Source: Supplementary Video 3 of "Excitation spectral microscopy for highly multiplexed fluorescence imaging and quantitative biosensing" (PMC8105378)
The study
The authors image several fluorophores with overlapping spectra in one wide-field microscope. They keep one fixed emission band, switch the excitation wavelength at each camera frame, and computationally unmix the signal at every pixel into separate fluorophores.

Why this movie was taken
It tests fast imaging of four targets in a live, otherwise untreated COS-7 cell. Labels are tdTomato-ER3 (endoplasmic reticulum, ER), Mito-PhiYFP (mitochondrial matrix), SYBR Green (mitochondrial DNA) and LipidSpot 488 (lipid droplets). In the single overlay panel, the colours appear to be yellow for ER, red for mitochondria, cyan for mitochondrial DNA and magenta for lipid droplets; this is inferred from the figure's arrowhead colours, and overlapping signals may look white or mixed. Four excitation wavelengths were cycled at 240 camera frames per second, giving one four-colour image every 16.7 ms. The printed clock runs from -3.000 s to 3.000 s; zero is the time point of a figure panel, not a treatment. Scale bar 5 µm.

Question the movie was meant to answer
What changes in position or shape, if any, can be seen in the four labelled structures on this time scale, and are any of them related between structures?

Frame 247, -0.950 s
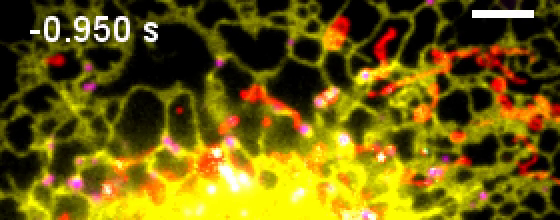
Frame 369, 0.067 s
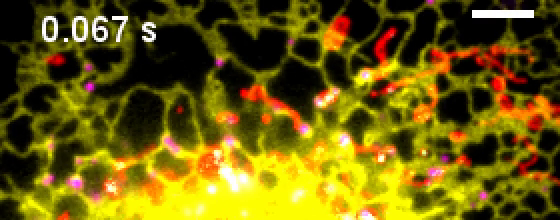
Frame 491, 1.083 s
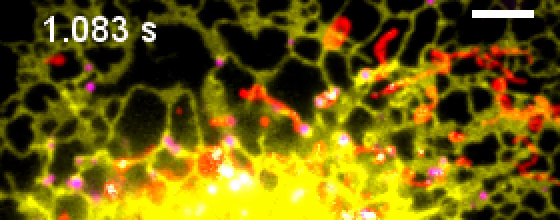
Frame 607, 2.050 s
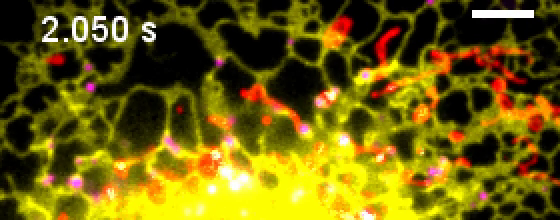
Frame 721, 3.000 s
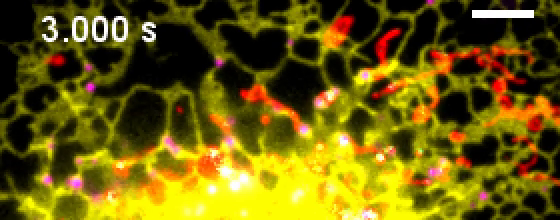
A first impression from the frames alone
Two spontaneous lipid-droplet coalescences within six seconds in one untreated cell edge. Frames: two separate elongated droplet structures each become one round, brighter droplet within a single 16.7 ms image (0.000 to 0.017 s and 2.517 to 2.533 s). Their summed signal is essentially kept, and neither product splits again before the end. Established: droplet monolayers normally resist fusion, so homotypic fusion is thought to be rare without phospholipid imbalance. Inference: two events among the limited number of droplets in view is too frequent to be a steady rate, because droplets would soon be depleted. The pairs may have been primed (hemifused or short of phosphatidylcholine), or dye and intense illumination may have lowered the barrier. Clock zero is a figure time point, so the first event may have been selected for; the second is less likely to have been.

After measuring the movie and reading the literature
Two clear, two likely lipid-droplet mergers
In a six-second film of one otherwise untreated cell, touching fat droplets snapped together within about a sixtieth of a second at two clear sites and two probable ones; the paper points out only one of these mergers, and why they came so close together is untested.

Lipid droplets are fat stores wrapped in a phospholipid monolayer that normally keeps neighbours from merging. The first reader saw two mergers in six seconds; both are real. At frames 361-363 and 663-665, an elongated pair of near-equal droplets about half a micrometre apart becomes one round, brighter droplet within one image. Signal does not fall, where losing a droplet would roughly halve it; it rises 4-5% in a wide aperture, so exact conservation is not shown. Neither product splits again, and control droplets stay steady. The stage does not drift and no frames are repeated.

Two more steps of the same kind appear. At -1.18 s a bright droplet absorbs a dimmer neighbour, and at 0.25 s the tail of a perinuclear chain rounds up. Both are partly saturated, so I call them probable. One blind scan flagged all four sites and found the authors' own fusion in Video 4; two cruder scans had listed only the second event.

Rounding within 17 ms is expected of such small oil droplets once their monolayers open (established physics, inference here). The number is the surprise. Murphy and colleagues saw no unequivocal fusion in fibroblasts over 5-30 minutes and warned that most apparent fusions were droplets stacked in depth. Stacking fits poorly with sudden, irreversible rounding, but only fast volumetric imaging would exclude it. With roughly 8 to 20 touching pairs, counted by eye, such a rate could hardly last beyond a minute or so. That is one cell.

The cause is untested. In the slower Video 2, two close pairs look unchanged over ~97 s. The paper quotes about 27 µW for fast and 6 µW for slow recording, and fusions in laser-bleached areas of HeLa cells have been blamed on the laser. But this compares one cell with another, pair tightness was not matched, and both fast clips were featured because of a fusion. Nothing clear precedes the mergers beyond a slight approach at the second. Hemifusion and phosphatidylcholine shortage cannot be tested. ER changes accompany three events at one averaging window but not consistently at others, and may be consequences.

The source paper reports and marks only the clock-zero event, plus a separate ER-mediated fusion in Video 4. What is left as new is one clear and two probable further mergers, and their bunching. Observation confirmed; the 'too frequent' argument partly supported; mechanism open. Next: fusions per touching pair at several light doses in many cells, a dye-free control and fast volumes.

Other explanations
1. Droplets stacking in depth without fusing. For: single-plane wide-field image; Murphy et al. found 69.9% of apparent fusions separate in z. Against: abrupt one-image steps, round products, no reversal at A, B and C. Not excluded without fast volumes. 5% for A and B, 15 to 20% for C and D.
2. Unmixing or display artefact. For: four sequential excitations, perinuclear speckle, saturation at C and D. Against: A is a clean magenta pair beside a dark gap, controls are steady, steps persist. 2% for A and B.
3. Movement or loss of one droplet. Loss would roughly halve the signal; it does not fall. The real hop at (443,157) was spread over about four images. 2%.
4. Chance or selection. Clock zero is event A, so the window was chosen for it; B, C and D were not the stated reason. 25% for the bunching.
5. ER pull drives fusion. The paper notes ER retraction at A. ER change exceeds all null times at the 10-frame window for A, B and C, but not consistently otherwise: fraction of nulls as large is 0.032, 0.003 and 0.295 at 3 frames and 0.033, 0.078 and 0 at 25 frames. Rounding itself or LD/ER crosstalk could cause it. Contributing cause 25%, overlapping the others.

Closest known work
Nearest: PMC8105378 (source, opened). Same movie, event A reported and plotted, plus one fusion in another recording. Left as new: event B, probable events C and D, and their bunching in one cell.

PMC3009727 (Murphy 2010, opened): no unequivocal constitutive fusion in NIH-3T3 over 5 to 30 min; false fusions in projection; drug-triggered fusion <10 s then ~100 s of core merging. Differs: oleate-loaded droplets, other cells, slower imaging.

PMC11672300 (opened, passages): LD-LD fusions in repeatedly bleached areas of HeLa cells, 'likely due to intense laser perturbation'. Nearest precedent for the light idea, so that idea is not new in kind. Differs: laser bleaching and other dyes, against a ~27 µW filtered lamp and LipidSpot. It cites earlier work on new modes of droplet fusion that I could not open.

PMC12692553 (opened, passages): protein-free model droplets; monolayer fusion is the barrier, lowered by cone-shaped lipid. In vitro only.

PMC4755750 (CIDEA) and PMC11901133 (CCT-alpha): abstracts only.

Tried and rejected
Two scans gave NaN from a scaling error. Two cruder scans were dominated by perinuclear speckle and a droplet hop, and listed only B; a noise-normalised scan replaced them. Blob counting could not register mergers (55 to 56). Video 1 scan rejected: its steps are edits where channels are added. Video 2 scan (every 4th frame) flagged small steps, d' up to 6.9, including one beside the close pair at (236,196), 8% of patch signal; these were not inspected frame by frame, and no planted positive control was run, so 'none' rests on the start, middle and end images. Video 4's own fusion is noisier than A and B: summed signal rises from about 39,000 to 48,000 and the later aspect varies 1.07 to 1.42 as the tracked crop contains other structures. 'Intense illumination' as worded: the paper reports tens of microwatts. Searches for light-induced droplet fusion found only PMC11672300's remark.

